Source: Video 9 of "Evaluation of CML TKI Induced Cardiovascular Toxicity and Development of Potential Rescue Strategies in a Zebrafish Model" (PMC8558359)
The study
The authors treat zebrafish embryos with tyrosine kinase inhibitors used or developed for chronic myeloid leukemia, alone or together with common anti-hypertensive drugs, and examine embryo morphology, blood vessels and circulation.

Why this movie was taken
It is one of a set of live recordings used to assess circulation in embryos given ponatinib (a kinase inhibitor) together with one anti-hypertensive drug. Here the label reads ponatinib (3 µM) + macitentan (5 µM); macitentan is an endothelin receptor antagonist. Drugs were added at 2 days post fertilization and embryos were examined at 4 days. The study uses the Tg(kdrl:EGFP) line (GFP in endothelial cells), but this is a single-panel transmitted-light view without visible fluorescence, so no marker is shown. Live videos were taken on a Zeiss Axio Zoom.V16 stereo microscope. The file has 302 frames; frame interval, playback speed and scale are not given, and no clock is printed.

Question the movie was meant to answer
What is the state of blood circulation in an embryo treated with this drug combination?

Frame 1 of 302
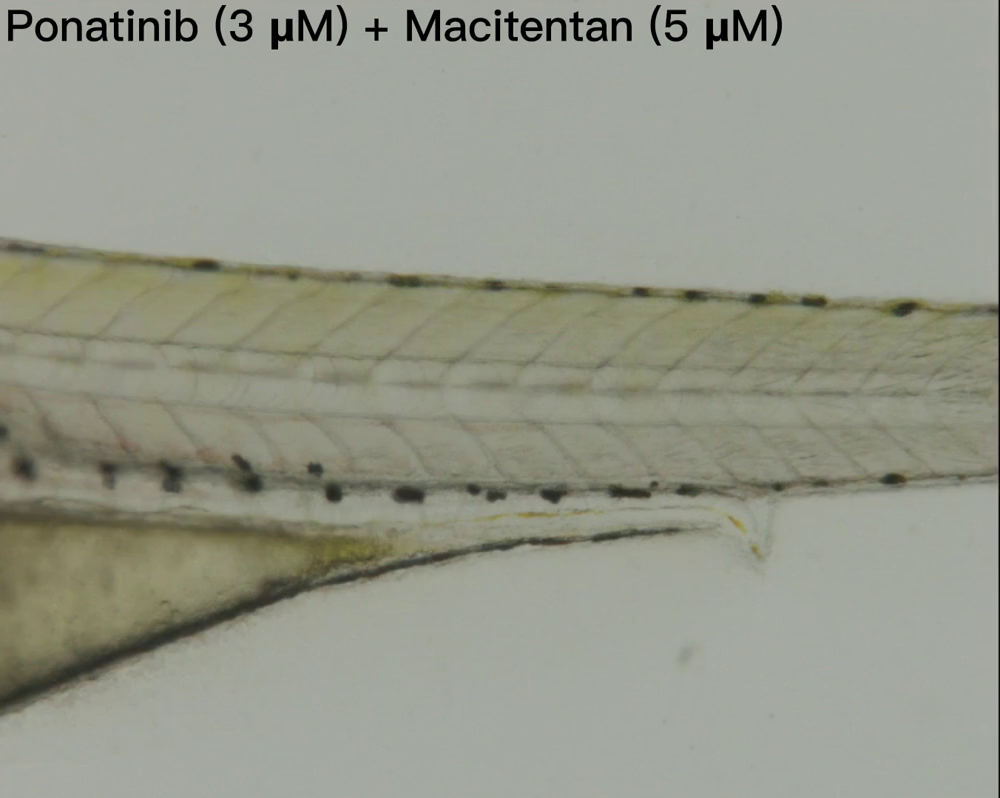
This is the trunk and anterior tail of a 4-day zebrafish embryo, where the heart normally drives red cells tailward through the dorsal aorta, up and down intersegmental vessels along the somite boundaries, and back through the posterior cardinal vein. The two axial vessels run beneath the notochord, above the gut and yolk. Because small embryos get enough oxygen by diffusion, they can survive for days with poor flow, so tissue integrity alone does not prove circulation.

Ponatinib inhibits BCR-ABL but also VEGF, FGF and PDGF receptors and other kinases, so it can injure vessels or heart. Macitentan blocks endothelin receptors and hence endothelin-driven vasoconstriction; the movie asks whether blood moves when both are present.

The trunk is straight, with regular chevron myotomes, a clear notochord, pigment cells along the dorsal and ventral margins, and a gut reaching the vent with yellow material in its lumen, so the trunk has kept its basic organization. The yolk still forms a thick wedge, which may mean slow yolk use or swelling. I see no dense red column in the axial vessels, only faint reddish tints in the ventral trunk, but sparse or fast-moving cells would be hard to see. One still cannot show flow; displacement of blood cells between frames must decide it.

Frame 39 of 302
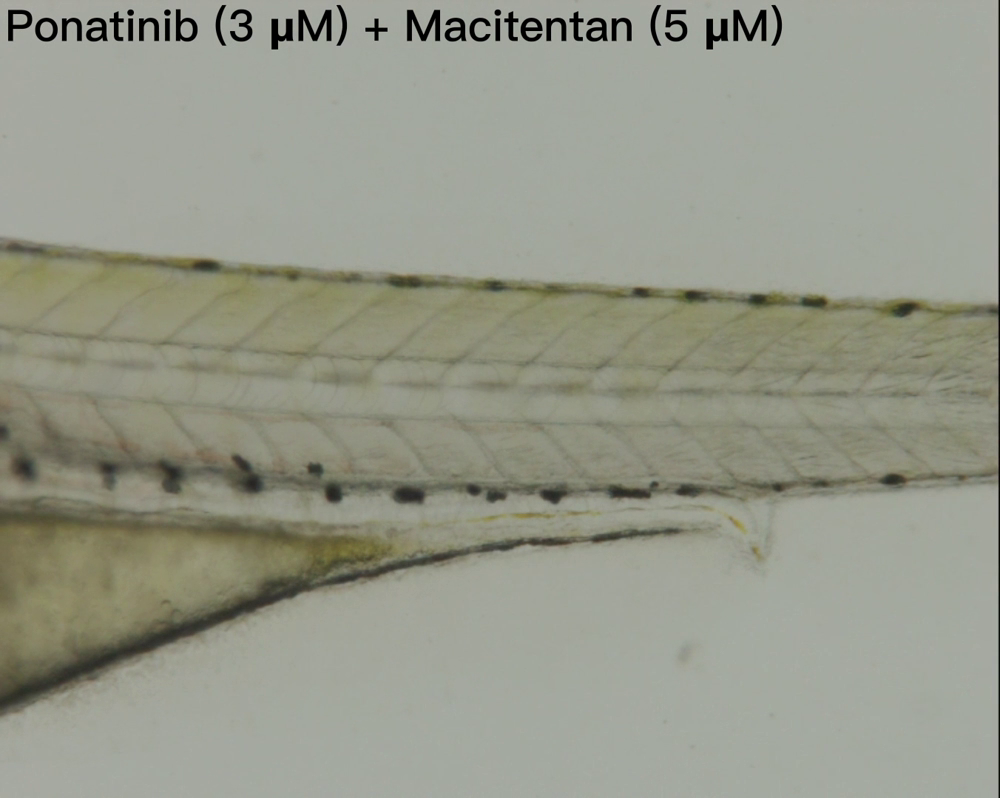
The trunk has no moving bloodstream in this interval. From frame to frame, neither the dorsal aorta under the notochord nor the posterior cardinal vein above the yolk carries a patch or cell headward or tailward. In the study's vehicle-treated embryo, filmed as part of the same set, both vessels stream continuously and many intersegmental vessels carry cells, so ordinary red-cell flow should have been visible here. Haemoglobin tint remains only as short, separate patches along the vein and a faint trace under the notochord, probably red cells left standing in the vessels. Plasma moving without cells would be invisible.

The posterior gut is not still: its contents creep headward by about a twentieth of a myotome length, while the plug at the vent and the myotomes stay in place. Slow contraction of the gut wall is the probable cause, which would mean that gut muscle works although the trunk is not perfused. Weak pumping and blocked or narrowed vessels could each explain the lack of flow; without the heart or the endothelium in view, I cannot separate them.

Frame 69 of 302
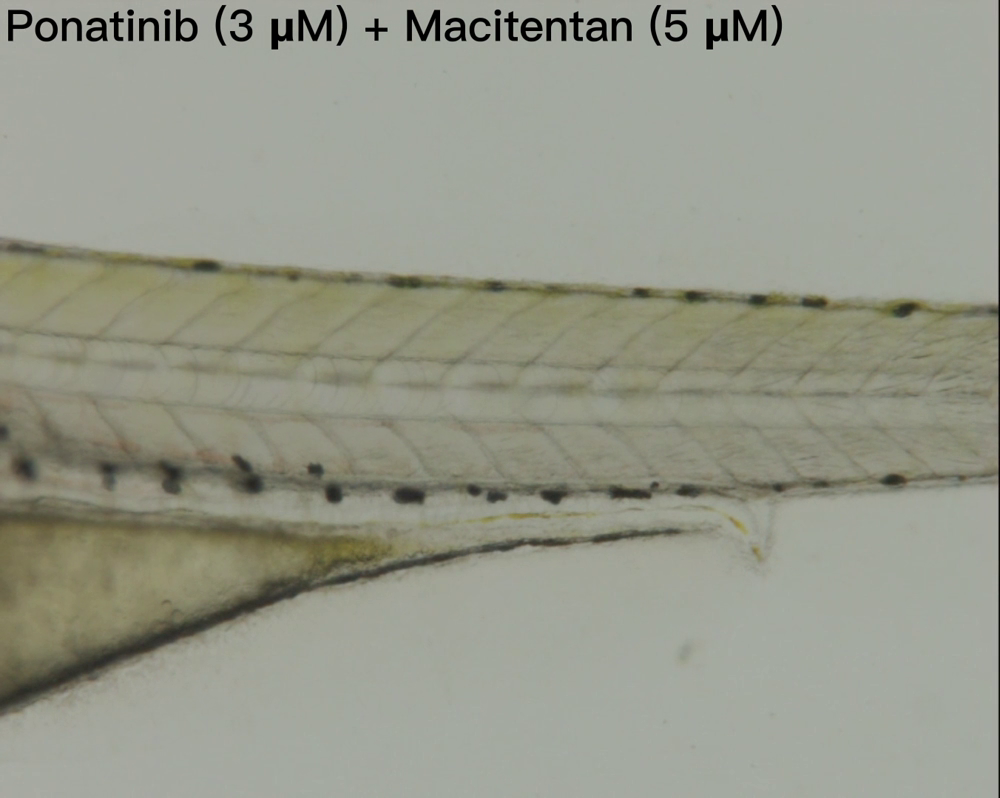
The axial vessels still carry no moving blood. The haemoglobin patches, probably red cells, keep the same places and strength along the cardinal vein above the yolk and at the lower ends of the anterior somite boundaries, and they fade toward the vent. With nothing entering or leaving them, they look like cells stranded in a vessel that no longer flows.

The uneven distribution is informative: a perfused vein should be filled along this whole stretch, as it is in the vehicle-treated embryo. Here little blood reached, or stayed in, the posterior trunk. If flow is blocked or the heart is too weak, relaxing vessels by blocking endothelin receptors might not restore it; that is a guess, and this embryo alone cannot test it.

The gut contents keep moving headward, now about a ninth of a myotome length from where they started, while the vent plug, myotomes and yolk stay put. The gut wall therefore probably sustains a slow, retrograde push.

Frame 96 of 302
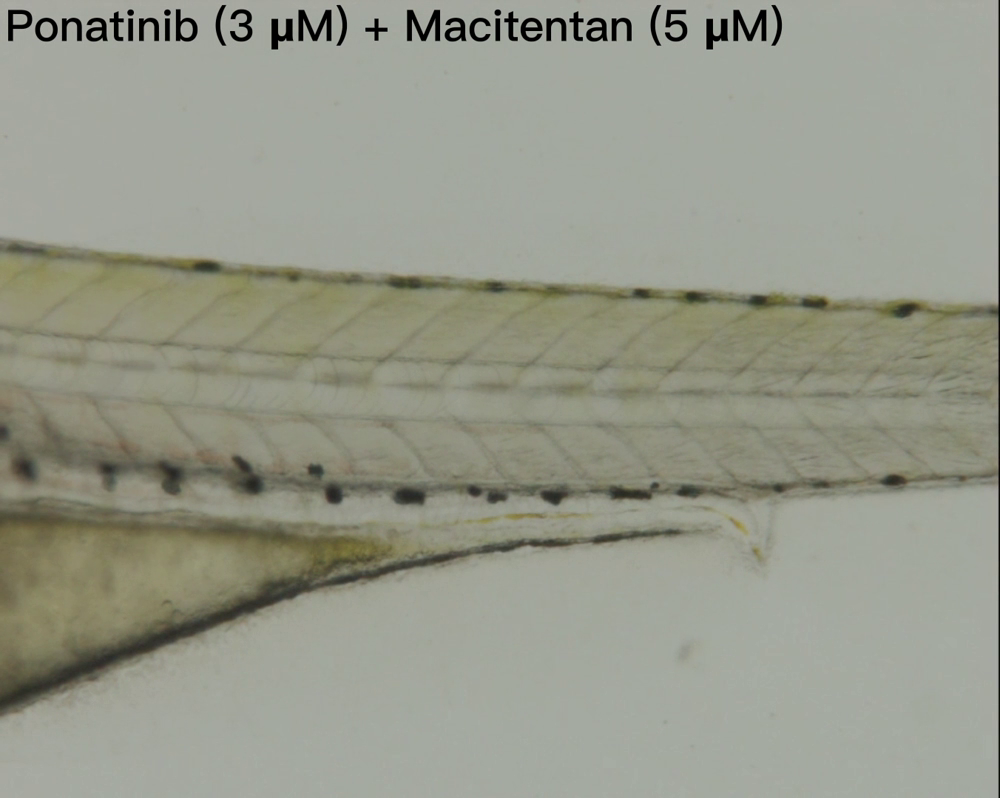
The ventral trunk vessels remain still. The haemoglobin patches, probably red cells, stay beside the same lower somite boundaries and pigment cells above the yolk, and no new patch appears toward the vent. In a flowing vessel the pattern of cells is replaced within a few frames, as in the vehicle-treated embryo, so these cells are retained and not passing through.

The axial vessels also show no rhythmic shift that would suggest an arterial pulse, in contrast to an embryo whose heart drives the trunk. That does not prove cardiac arrest: a beating heart upstream of a closed or narrowed vessel could leave the trunk just as quiet. Plasma flow without red cells also stays possible, so the cause remains open.

The gut contents drift farther headward but more slowly than before, to about a seventh of a myotome length in total, while the vent plug does not follow. The retrograde push of the gut is probably fading.

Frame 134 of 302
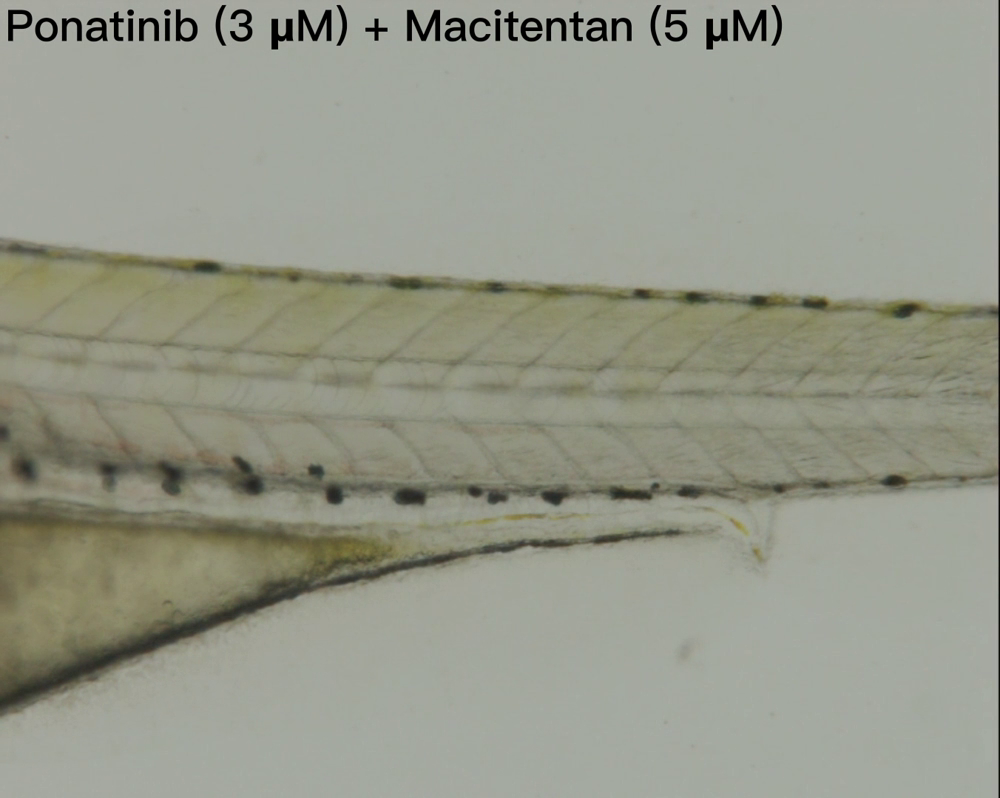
The circulation does not change: no blood moves along the aorta, the cardinal vein or the somite boundaries. The haemoglobin patches, probably red cells, stay between the lower somite boundaries above the yolk, and a fainter, thin trace lies just beneath the notochord, where the dorsal aorta runs. That trace is steady too, so a few cells probably also stand in the aorta. Both limbs of the trunk circuit, arterial and venous, therefore seem stalled, which fits loss of the pressure difference that normally drives cells from one to the other. Whether the heart fails to supply that pressure or the vessels do not let it through cannot be seen here.

The low haemoglobin signal toward the vent persists, so few red cells lie in the posterior trunk. The headward shift of the gut contents nearly stops, at about a sixth of a myotome length from the start. The myotomes and pigment cells hold their positions.

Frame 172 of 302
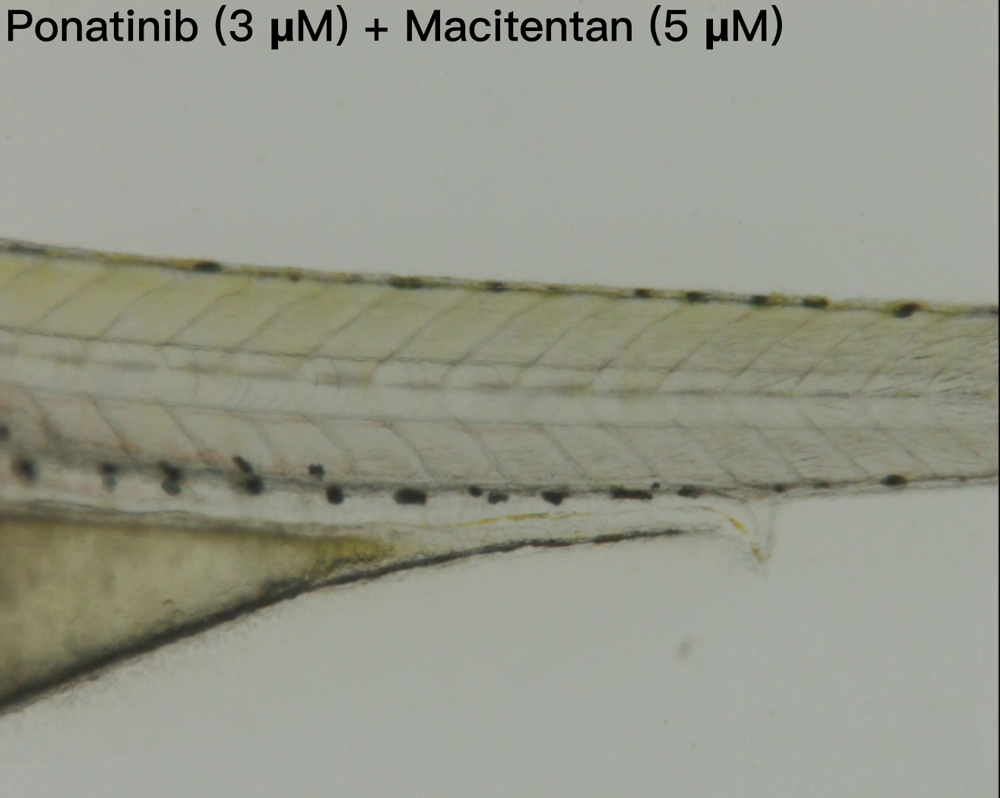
The circulation stays stalled: the haemoglobin patches, probably a few red cells, remain in the anterior cardinal vein and the thin trace remains under the notochord, and nothing advances toward the head or tail.

The two strongest patches lie near the lower ends of somite boundaries, roughly where venous intersegmental vessels join the cardinal vein. Cells could have lodged at such junctions when flow failed, but that is a guess, because the vessel walls are not resolved. No cells climb the boundaries toward the back. In the vehicle-treated embryo cells can be seen moving in many intersegmental vessels, so their lack here shows that these branches are not carrying a regular stream of red cells, whether or not the vessels themselves are still open.

The gut contents reverse and slip slightly back toward the vent. The earlier headward push has probably relaxed, letting the contents recoil, or a weak tailward contraction has begun. The myotomes and yolk do not visibly change.

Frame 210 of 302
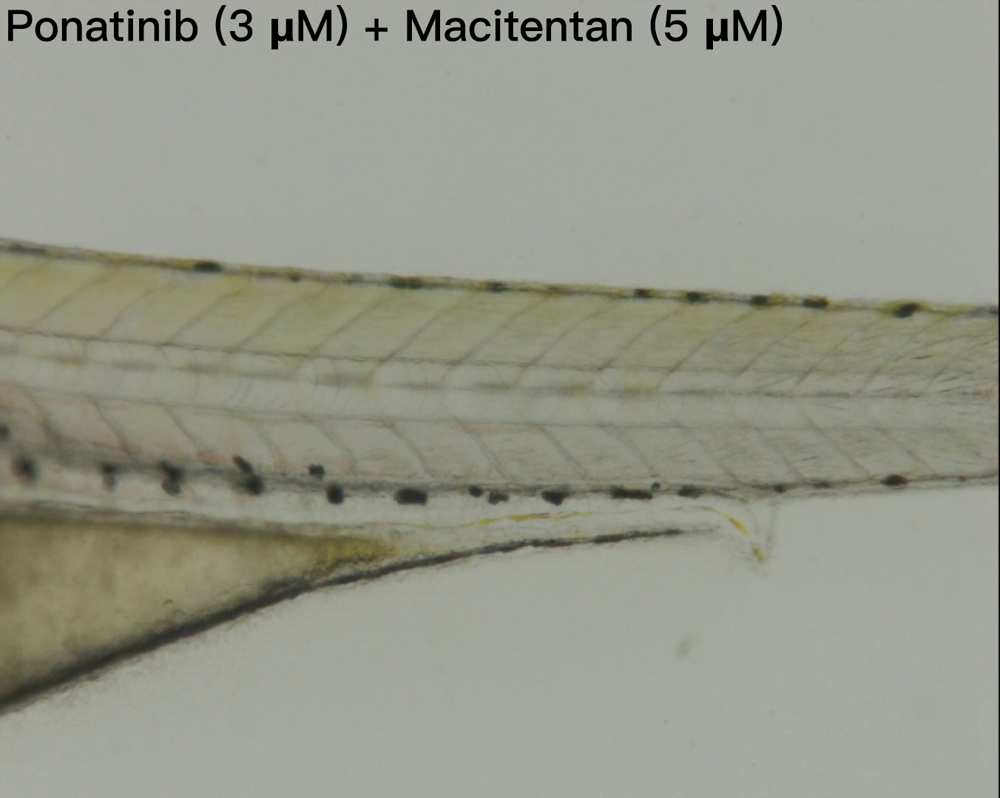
The trunk circulation does not restart: the anterior cardinal vein still holds its fixed patches of haemoglobin, probably a few red cells, and none travels.

Weak tint also lies along the lower part of the most anterior somite boundaries, between the level of the vein and the notochord. A few red cells may stand in the lower intersegmental vessels there, or in deeper vessels seen through the muscle. They do not progress toward the back, so they show red-cell content and not perfusion. An open vessel driven by a normal heartbeat would keep replacing this pattern; its persistence fits stasis of red cells, with unseen plasma seepage still possible. The region near the vent remains poor in haemoglobin.

The gut contents continue their small slip back toward the vent but recover only about a quarter of their headward shift. This back-and-forth mixes the contents locally and has not emptied the gut.

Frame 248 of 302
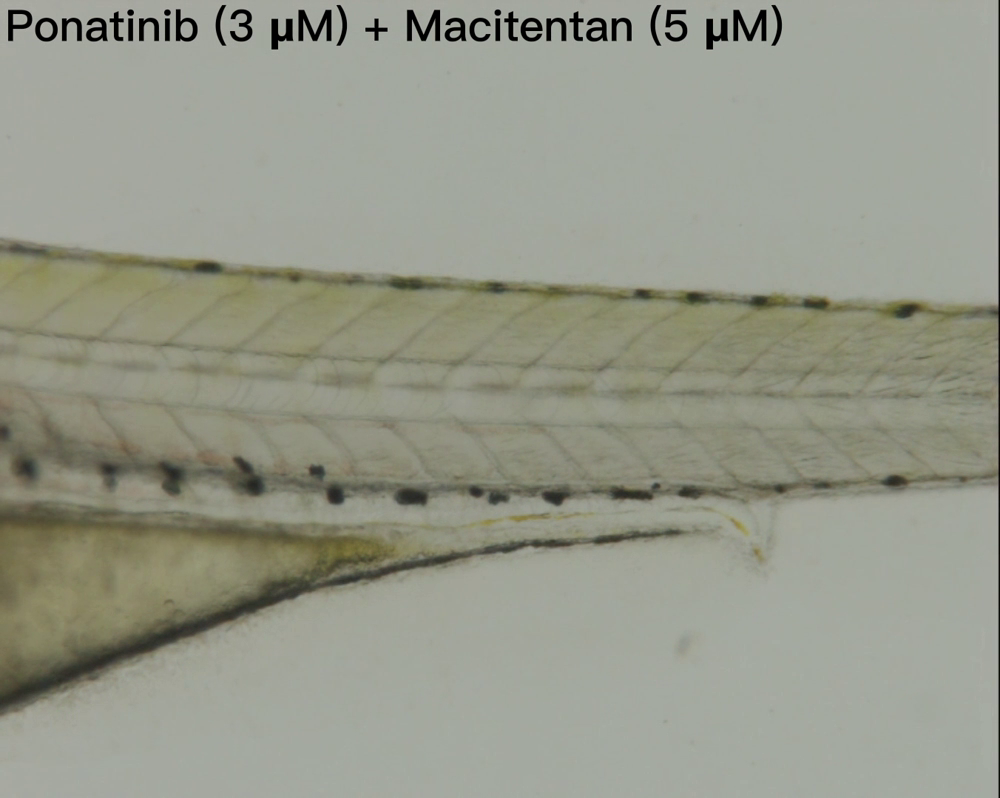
The trunk vessels remain stalled, with the same haemoglobin patches, probably red cells, standing along the anterior cardinal vein and at the lower ends of the same somite boundaries. No cell enters or leaves them.

The tint keeps to narrow, vessel-like tracks and does not spread into the myotomes or pool above the yolk. This argues against a large haemorrhage here and suggests that the remaining red cells are inside vessels, though small leaks or bleeding elsewhere could be missed. Loss of pumping, narrowed or blocked vessels, or too few cells is therefore more likely than local blood loss to explain the poor filling. The break in the tint between patches may mark collapsed or empty vein, but the endothelium is not shown.

The gut contents settle and scarcely move, so the slow swing of the posterior gut has ended for now. The muscle and notochord do not visibly change.

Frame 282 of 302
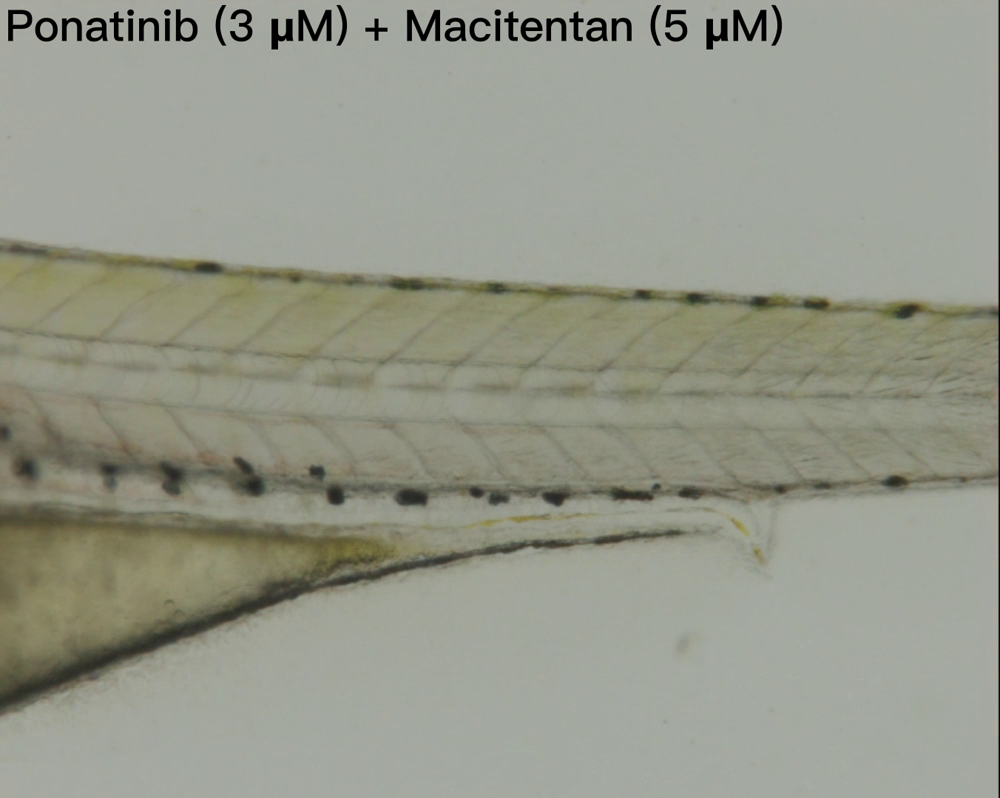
The circulation does not visibly change: the haemoglobin patches, probably red cells, stand at the same lower somite boundaries and along the same stretch above the yolk. There has been no surge, clearing or refilling of the vessels in any frame so far, which makes a brief pause in an otherwise brisk circulation less likely. Stasis of the trunk red cells is the best reading.

Blocking endothelin receptors has therefore not visibly given this embryo a trunk circulation. The study's embryo given ponatinib alone shows the same lack of movement, while those given ponatinib with azilsartan or valsartan have streaming blood in both axial vessels. Endothelin-driven constriction is thus probably not what limits flow here, but that rests on one embryo per treatment, and whether heart or vessels failed remains unknown.

The gut contents stay almost still. The myotomes and notochord hold their form, so poor flow has not visibly broken down the trunk tissue.

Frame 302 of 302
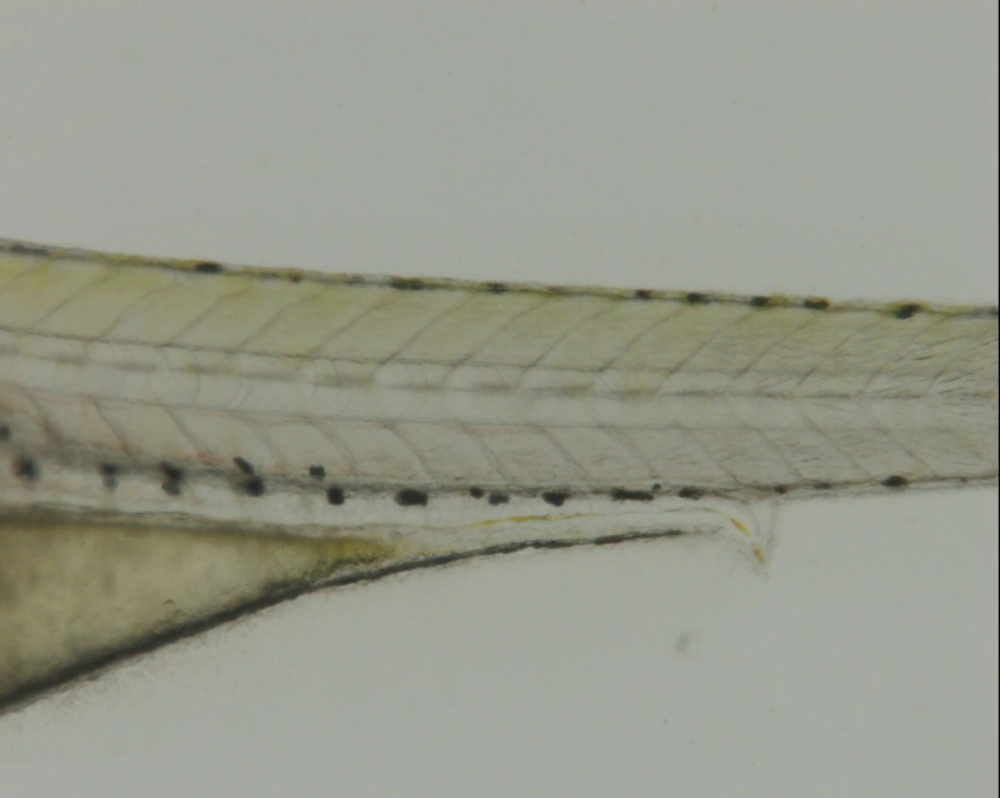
The circulation did not restart before the recording ended. The haemoglobin patches along the anterior cardinal vein and the lower ends of the anterior somite boundaries, probably red cells, lie where they were in the first frame. Red-cell flow in this stretch of trunk is best described as arrested while it was filmed; plasma flow without cells, or isolated cells too faint to see, cannot be excluded.

In normal embryos, trunk circulation starts at about one day, before the drugs were added here. If the patches are red cells, flow probably delivered them earlier and later stopped. That fits failure of a circulation already established better than vessels that never opened, but it is a guess. In another study, ponatinib given from two days weakened the heart and at 2 ppm stopped trunk blood flow, with no clots seen [PMC9570146]. Heart failure is therefore a strong candidate, but vessel narrowing or clotting remain possible. Separating them would need views of the heart and the kdrl:EGFP endothelium.

